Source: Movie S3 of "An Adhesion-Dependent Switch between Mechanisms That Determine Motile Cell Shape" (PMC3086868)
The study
The authors culture epithelial keratocytes from scales of the Central American cichlid Hypsophrys nicaraguensis and replate them on glass coated with different densities of RGD peptide, which cells bind through integrins. They test how the strength of adhesion to the surface, together with myosin contraction and the actin network, affects the shape and movement of the cells.

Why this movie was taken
It is the high-adhesion example in a set of three single-cell movies; the other two show low (0.8 µg/ml) and intermediate (4 µg/ml) coating. A single live cell crawls on glass coated with 500 µg/ml PLL-PEG-RGD. No drug treatment or fluorescent marker is mentioned; the image is greyscale and appears to be phase contrast. Single panel, no printed clock or scale bar. Playback is 30× real time. The methods give 5 s between frames for films of edge dynamics, which probably applies here but is not stated for this file. Pixel size is not given.

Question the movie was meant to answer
How do the shape, the edge and the movement of a keratocyte behave over time on a strongly adhesive surface?

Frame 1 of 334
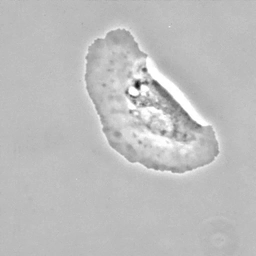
This fish epidermal keratocyte is already polarised, with a broad, thin lamellipodium along its convex side and a thick cell body, holding the nucleus and refractile vesicles or droplets, set against a straight rear margin. From other work, actin filaments polymerise against the membrane at the front, integrins couple that network to the RGD peptides on the glass, and myosin II contracts the network at the rear, helping to disassemble actin, haul the body forward and release old adhesions. Membrane tension ties the edges together, so front and rear normally advance in step and the cell glides with a steady fan shape.

The experiment turns up the grip: dense RGD should offer many integrin bonds, probably slowing rear release and resisting the contraction that keeps the network coherent.

The cell is widely spread now, yet its front is not one smooth arc. The margin is finely serrated and broken by shallow notches between lobes, which suggests that protrusion is uneven along the edge. The rear looks taut between two corners, as expected if contractile actin bundles span it, and the bright halo there marks the thick body's steep edge. Lamellipodium flares beyond both corners. Shape predicts travel toward the convex side, but a single frame cannot show movement.

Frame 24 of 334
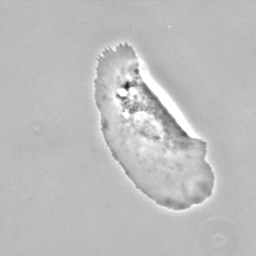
The keratocyte is redistributing its protrusion. Over about two minutes (if frames are 5 s apart), the lamellipodium on the nucleus-side flank pushes out into a large lobe, while the vesicle-side flank draws back. Actin assembly is probably outpacing retrograde flow in the new lobe, whose phase-dark rim suggests thicker or denser fresh network. On the opposite flank, the fine serrations sharpen into teeth as the edge withdraws, as expected if membrane retracts between points still held by adhesions.

Protrusion is patchy even near the lobe: the margin beside the nucleus-side rear corner first caves in, then partly refills as the lobe spreads sideways. Such local switching fits strong grip stalling some stretches of edge, though competition for actin or membrane could contribute.

The rear keeps moving, staying taut, and the body and nucleus follow toward the convex side. My predicted direction therefore holds for the body, but the front advances mainly at one flank, so the cell is elongating and perhaps turning.

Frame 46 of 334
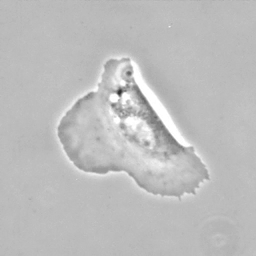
The keratocyte switches its protrusion to a new site: the middle of the front, nearly quiet before, now drives out a large lobe, while the nucleus-side lobe stalls and retracts. The new lobe starts as small phase-dark bumps on the margin beside the body, which merge within about a minute (at 5 s per frame), then expand fast before outward growth slows. Its dark rim also spreads sideways toward the nucleus-side flank, so protrusion seems to travel along the edge. Probably actin assembly starts locally and recruits neighbouring stretches.

The stalled lobe's smooth margin grows teeth as it withdraws, repeating what the vesicle-side flank did earlier and supporting retraction between lingering adhesions. That flank keeps shrinking, and its teeth blunt as those anchors presumably let go.

The rear and body still advance toward the convex side, so the elongation and possible turn I inferred were more likely a passing burst. Later keratocyte work describes adhesion-dependent protrusion waves; one cycle here cannot establish that.

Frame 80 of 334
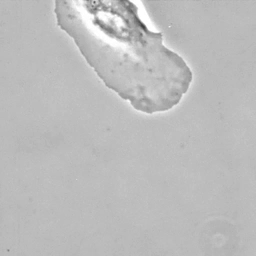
The keratocyte sends its protrusion travelling sideways along the leading edge. Over about three minutes (at 5 s per frame, with a probable short pause at a late refocus), the lobe fills the notch beside it, then its active tip moves through the nucleus-side front and round to the rear corner, overrunning the toothed remnant of the earlier lobe. Behind it, the mid-front stalls, draws in slightly and turns serrated. This strengthens the travelling-wave reading: each stretch protrudes, then shuts off as its neighbour starts. In later keratocyte work, maturing adhesions sequester VASP, an actin-elongation factor, ending local protrusion; that could apply here, but nothing in this movie labels it.

Dark patches within the fresh lobe are probably thickened or ruffled lamellipodium. The body does not glide evenly: it more than doubles its speed as the rear corners draw together, shortening the rear by about a fifth. Two thin strands trail briefly at the nucleus-side corner, and the vesicle-side flank shrinks to a spiked stub while the front beside it fills out into a rounded lamellipodium. Rear release is probably speeding up while the front switches. In the last frame the field is recentred, which crops the vesicle-side flank.

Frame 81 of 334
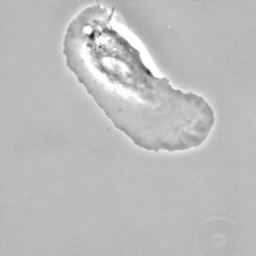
The keratocyte has driven its nucleus-side lobe farther out sideways. Measured from the nucleus, the lobe's rounded tip reaches well beyond its previous limit, while the front margin gains nothing and probably loses a little ground. The rear-facing edge of the lobe, recently smooth and dark-rimmed, is now scalloped, so that stretch has probably stalled, as expected once active assembly moves on. Dark streaks behind the tip are probably ruffles or folds in the new lamellipodium.

The field is recentred again, and this much reshaping looks too large for one 5 s step, so recording probably paused. Neither the speed of the lobe nor the cell's travel can be read across the gap.

Back in view, the vesicle-side flank still carries the rounded lamellipodium that had replaced its older, shrinking margin. The spiked stub at its rear corner is drawn out into thin strands, which look like retraction fibres, membrane held by lingering adhesions. That fits slow release under strong grip, though the strands alone don't prove it.

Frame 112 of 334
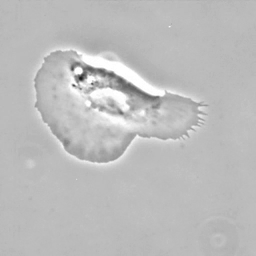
The keratocyte launches another protrusion wave from a new site, the front margin beside the vesicles. The lobe appears within about 50 s (at 5 s per frame), spreading first both ways. Its rearward arm fills out around the vesicle-side corner and stalls with a serrated edge, while the smooth, dark-rimmed arm keeps moving along the front, pushing the notch ahead of it toward the nucleus side. This repeat strengthens the wave reading, although the starting site is not fixed.

The old nucleus-side lobe is still extending for the first 40 s, so the new lobe emerges before it stops; only then does it withdraw, drawing its teeth into long spikes, probably retraction fibres held by lingering adhesions. That order allows competition for actin or membrane, but maturing adhesions could shut the old lobe down independently.

The vesicle-side rear corner advances farther than the nucleus-side corner, so the body pivots. Lopsided protrusion and uneven rear release probably steer this turn. The rear stays taut, except that a faint rounded bulge swells from it beside the vesicles and persists. It is probably a bleb, membrane lifted off the cortex by contractile pressure, though nothing here labels the cortex.

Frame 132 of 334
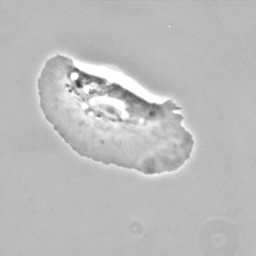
The keratocyte carries this wave through the nucleus-side front into the retracting flank. In about 50 s (at 5 s per frame) the lobe fills the notch, briefly restoring a nearly continuous convex front; its active tip then bulges sideways and partly overruns the old lobe's spiked edge. Teeth nearest the wave give way to a smooth, dark-rimmed margin, while spikes remain at the rear corner. A stalled stretch can therefore restart, perhaps once old adhesions have released or fresh actin assembly spreads in from its neighbour.

Behind the tip, the mid-front gains almost nothing, and the vesicle-side front draws in and stays finely serrated. This closely repeats the earlier cycle, making a travelling switch more likely than random local stalls. The patchy dark texture in the lobe is probably ruffling lamellipodium.

The body keeps advancing behind a taut rear, but at less than half its speed early in the previous wave. The bulge beside the vesicles flattens away. The two rear corners now move forward by similar amounts, so the earlier pivot seems to have eased.

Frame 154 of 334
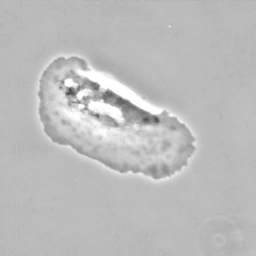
The keratocyte finishes one protrusion wave and starts others at separate sites. Within about 35 s (at 5 s per frame), the nucleus-side lobe fills its flank and absorbs most of the rear-corner spikes. Then it stalls, and its smooth margin becomes toothed, as this same flank has done after each earlier lobe.

New protrusion then appears in three places: a dark-rimmed bump at mid-front, spreading toward the nucleus side; a flap curling around the vesicle-side rear corner; and a rounded bulge at the vesicle-side front. The front between the bulge and mid-front lobe barely advances. A single wave circulating along the edge is therefore too simple; local actin assembly probably ignites at several sites, perhaps because strong adhesion weakens mechanical coordination between them.

The rear-corner flap points away from travel, so protrusion there is not confined to the front. The taut rear still advances, by more than the nucleus does, so contraction and adhesion release probably narrow the body while the front remains uneven.

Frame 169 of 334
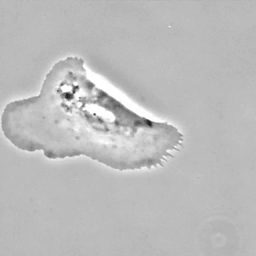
The keratocyte now commits most of its protrusion to one of the competing sites. The vesicle-side front bulge starts slowly, speeds up, then drives outward as a smooth, dark-rimmed lobe that has not clearly slowed after about 75 s (at 5 s per frame). Its forward arm also spreads toward mid-front, while the adjoining vesicle-side flank stays put or withdraws slightly, leaving a deep notch.

The other sites lose out: the mid-front bump gains almost nothing outward, and the rear-corner flap stalls with a serrated edge. The nucleus-side flank withdraws as the lobe expands, its teeth lengthening into spikes, probably membrane held at lingering adhesions. This timing fits competition for actin or membrane, but the flank was already toothed beforehand, so its retraction could be independent.

The taut rear advances most at the nucleus-side corner and hardly at the vesicle-side corner, so the body pivots toward the new lobe, reversing the earlier turn.

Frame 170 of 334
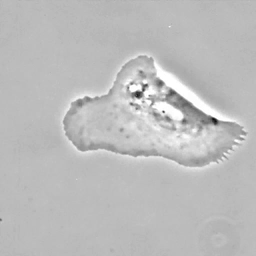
The keratocyte's new lobe passes from outward thrust toward stalling, while its protrusion spreads along the front. Measured from the nucleus, the tip on the vesicle-side front has gained a little more ground. Its smooth margin has become finely scalloped, with dark patches, probably ruffles, along the rear-facing edge. A phase-dark band now lines the front toward mid-front, where it has filled the notch and absorbed the small bump that had stalled. A stretch that lost out earlier has therefore been drawn back into protrusion, which again suggests that actin assembly spreads between neighbouring stretches of edge.

The nucleus-side flank draws in slightly and keeps its spikes, consistent with adhesions that still hold membrane. The notch behind the lobe, the rear-corner flap and the taut rear barely change relative to the nucleus.

The field is recentred here, and this change is too large for one 5 s step, so recording probably paused. Against specks on the glass, the body has moved only slightly and the lobe tip about as far as it had recently been moving in 15–20 s, so the gap was probably short.

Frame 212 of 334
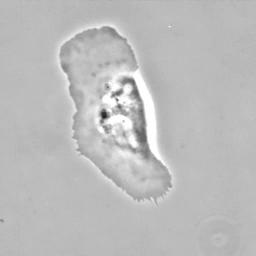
The keratocyte swaps one flank for another and swings its polarity axis round. Mid-front restarts as a small bump, drives out a smooth lobe within about 70 s (at 5 s per frame), then slows and grows spikes. Meanwhile the old nucleus-side flank collapses, its rear corner sweeping inward along stretched spikes. The former vesicle-side lobe retracts and the notch beside it fills.

As the mid-front lobe slows, the stalled vesicle-side rear corner restarts and sends a large, dark-rimmed lobe along the cell's long axis. This timing again fits competition for actin or membrane, though local restart is possible. Active protrusion now lies at one end of an elongated cell, not across its front.

The rear, until now one taut edge, is drawn into two arcs meeting at a point. That point moves inward with the cell, so it probably marks a slipping adhesion; it then disappears and the rear becomes smooth, as expected if contractile tension was released from a hold. The body pivots further toward the vesicle side, because the nucleus-side corner travels much farther.

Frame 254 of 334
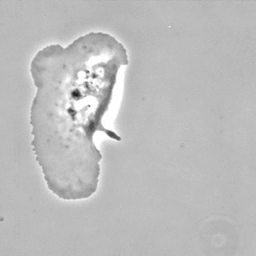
The keratocyte sends another wave from front to nucleus-side flank while its old rear corner is stripped into a tail. The lobe starts near mid-front, thrusts out for about a minute (at 5 s per frame), then stalls and serrates as its active tip sweeps sideways, overruns the retracting spiked flank and extends beyond it, slowing. The vesicle-side lobe stalls early and draws in, so the polarity swing I inferred was temporary.

The rear corner sharpens, forks and becomes a thin spur as lamellipodium withdraws around it. Its tip creeps forward, so its adhesions probably slip rather than hold rigidly. The body speeds up about sixfold while the corner is being stripped, peaks as the last broad attachment gives way to the spur, then slows by half while the spur remains. That timing suggests the corner's adhesions had restrained contraction-driven travel and that their loss discharged stored tension. The rear also rotates, continuing the turn toward the vesicle side.

Late on, a separate lobe erupts at the vesicle-side front while the nucleus-side lobe is still extending, so one need not fully stop before another begins.

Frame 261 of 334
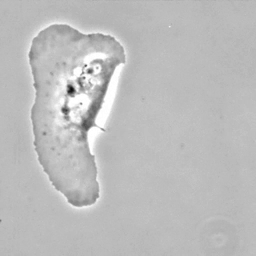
The keratocyte is retracting its tail while the new vesicle-side front lobe becomes the dominant protrusion. Over about 35 s (at 5 s per frame), the spur shrinks from a thick paddle to a thread, its tip moving steadily and clearly faster than the nucleus. That fits adhesions slipping or failing gradually under contractile pull while material drains into the body, rather than one abrupt detachment.

The lobe barely advances in the direction of body travel. It squares out sideways first, then drives along the cell's long axis, pushing the notch toward the vesicle-side rear corner and overrunning part of the stalled flank. At the other end, the nucleus-side lobe extends a little, stops, and narrows as its toothed front-facing edge withdraws. Competition for actin or membrane could explain this reversal, though that lobe was already slowing.

The mid-front hardly moves while the rear advances, so the cell narrows. The rear moves more near the spur than at the vesicle-side corner, continuing the pivot.

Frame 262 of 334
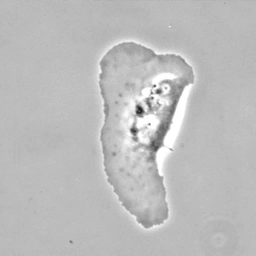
The keratocyte continues to extend its vesicle-side lobe along the long axis while the lobe's travel-facing edge stalls. Measured from the nucleus, the smooth outer end gains ground and the notch beside it shifts further toward the vesicle-side rear corner. The travel-facing margin turns serrated and lies slightly closer to the nucleus. A stalling stretch beside an advancing one again fits protrusion that shifts along the edge. On glass that margin may be holding still while the body catches up, so drawing closer need not mean true retraction.

The nucleus-side lobe becomes more angular and finely scalloped at its end, which supports its having stopped. The rear spur is slightly shorter but still present, so adhesions there probably keep slipping under contractile pull; the rear edge remains taut.

The field is recentred here and recording may have paused, so these small changes can't be turned into speeds, although the surviving spur suggests any pause was brief.

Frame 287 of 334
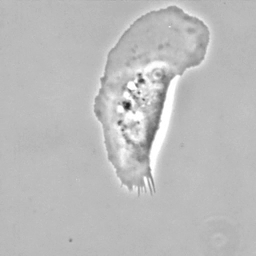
The keratocyte sends its vesicle-side protrusion round the end of the cell to the rear corner, while the opposite flank collapses. For about a minute (at 5 s per frame) the lobe drives along the long axis, then its tip slows and active protrusion shifts rearward. The smooth arm fills the notch, absorbs the stalled corner and bulges past it, away from body travel. Behind it, the front-facing margin withdraws, finely serrated. The taut rear itself never protrudes, probably because contractile actin there suppresses lamellipodium.

The nucleus-side flank starts withdrawing slowly, then faster, its blunt end drawing into long spikes that are probably retraction fibres at lingering adhesions. This again fits competition for actin or membrane, or independent contraction as adhesions fail. The rear spur vanishes within about 20 s, completing tail retraction.

The body advances while most of the front barely moves, narrowing the lamellipodium ahead of it. Late on, a small bump restarts at mid-front, perhaps seeding another wave before the first has stopped.

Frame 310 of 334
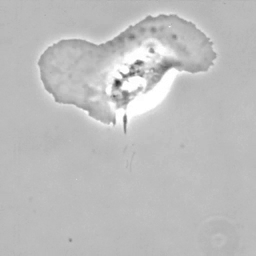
The keratocyte tears its nucleus-side end free and swings its body round behind a new leading lobe. The mid-front bump, which does seed another lobe, drives smoothly outward for nearly two minutes (at 5 s per frame) without clearly stopping. The vesicle-side lobe keeps extending for its first 40 s, then grows teeth and draws in slightly, again fitting competition for actin or membrane, or independent shutdown.

For about 75 s the spiked end only narrows and creeps inward, while the lobe grows and the body gradually speeds up. Then the body recoils from that end within about 40 s, peaking at roughly eight times its earlier speed and swinging the rear by about 30°. It leaves a dark spur and a few detached strands on the glass. Those strands are probably membrane or adhesion remnants whose bonds to RGD outlasted their link to the cell. The earlier corner's stripping also gave the body a surge, but its tip slipped along continuously; here the tip tears away abruptly, as if more tension were stored before the anchors failed.

The body shortens and its halo brightens, suggesting that it thickens. The vesicle-side rear corner hardly moves, so it acts as the pivot for a further turn.

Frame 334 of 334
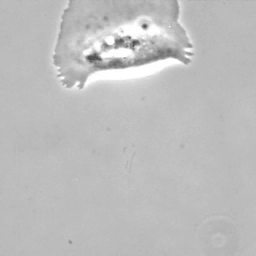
The keratocyte turns its leading lobe to face forward and rebuilds a single front-to-rear axis. Within about 20 s (at 5 s per frame), protrusion fills the notch, briefly giving a nearly continuous convex front. The lobe then thrusts forward, out of view, while its trailing side shifts toward the vesicle-side flank. Earlier waves often ran the other way, so the direction of spread is not fixed.

Both flanks withdraw steadily as the lobe advances, and their teeth lengthen at the rear corners into probable retraction fibres. Competition for actin or membrane remains possible, as does independent retraction.

The nucleus-side rear swings forward about the slower vesicle-side corner, and the body lengthens again along a taut rear. Contractile bundles probably span it once more after the recoil. The spur disappears early, whereas the detached strands stay put, supporting their reading as remnants left on RGD.

Over the movie, strong grip has not stopped crawling; the cell repeatedly loses and rebuilds its shape through local protrusion and uneven release.

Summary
This keratocyte crawls by assembling actin at its front while, from other work, integrins grip the RGD and myosin II contracts the rear. Front and rear stay poorly coordinated. Times assume 5 s per frame; the total is about 28 min, excluding probable pauses. By 2 min the initial fan protrudes mainly from one flank. From 3 to 11 min, lobes start locally and spread as waves along the front into the nucleus-side flank. Each stretch then stalls, serrates and withdraws, often leaving probable retraction fibres. From 12 min, several sites protrude at once and dominance switches between flanks. The rear stays mostly taut, apart from a probable bleb at 7–10 min and a catch at one point at 16–17 min. It lets go unevenly: a corner is stripped to a slipping spur by 21 min, and the nucleus-side end recoils at about 25 min, leaving strands on the glass. The body first pivots about 30° toward its nucleus side, then turns back through about 145° toward its vesicle side. It ends with one forward lobe and two retracting corners.

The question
On dense RGD, this cell keeps crawling but holds no steady shape. It shifts between rounded fan, elongated and lobed forms (frames 1, 81, 169, 261), yet its spread area stays within about 5%. Its edge alternates between smooth, dark-rimmed protrusion and toothed stalling or withdrawal, with waves clearest in frames 46–80 and 112–132. Its movement is slow, turning and uneven: body speed varies about eightfold, with bursts when nucleus-side corners let go (about 15, 20 and 25 min). The companion cells on intermediate and low coating, filmed with apparently the same optics, keep one coherent front and move about five times farther per frame. Another companion film shows toothed, shifting lobes after one cell moves onto dense coating. Adhesion is therefore a likely cause, but these are single cells. Absolute speed is unavailable because pixel size, exact interval and pauses are unknown, and the final front is out of view.

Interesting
First, protrusion waves run along the edge but lack a fixed starting site or direction, and stalled stretches can restart. This suggests an excitable edge with local shut-off, perhaps by adhesions sequestering VASP. I am confident of the waves, but not of the mechanism. Imaging VASP, actin and an adhesion marker together, then mislocalising VASP, would test it.

Second, one flank often withdraws as another lobe expands, and the nearly constant spread area fits a shared limit such as membrane tension or actin supply. Yet old and new lobes sometimes extend together for up to 40 s, so independent shut-off remains possible. My confidence is low to moderate. Correlating edge velocities across many cells, or locally triggering Rac while measuring tension with membrane tethers, would separate these.

Third, the rear releases in two ways: one corner tip slips continuously, while the other tears away abruptly and leaves strands. Both give the body a surge of speed, larger in the second. Bonds may fail at the glass in one and within the cell in the other. I am sure of the contrast at the tips and moderately confident of the reading. Labelled integrin and membrane in TIRF would identify the remnants; graded blebbistatin would test contraction's role.

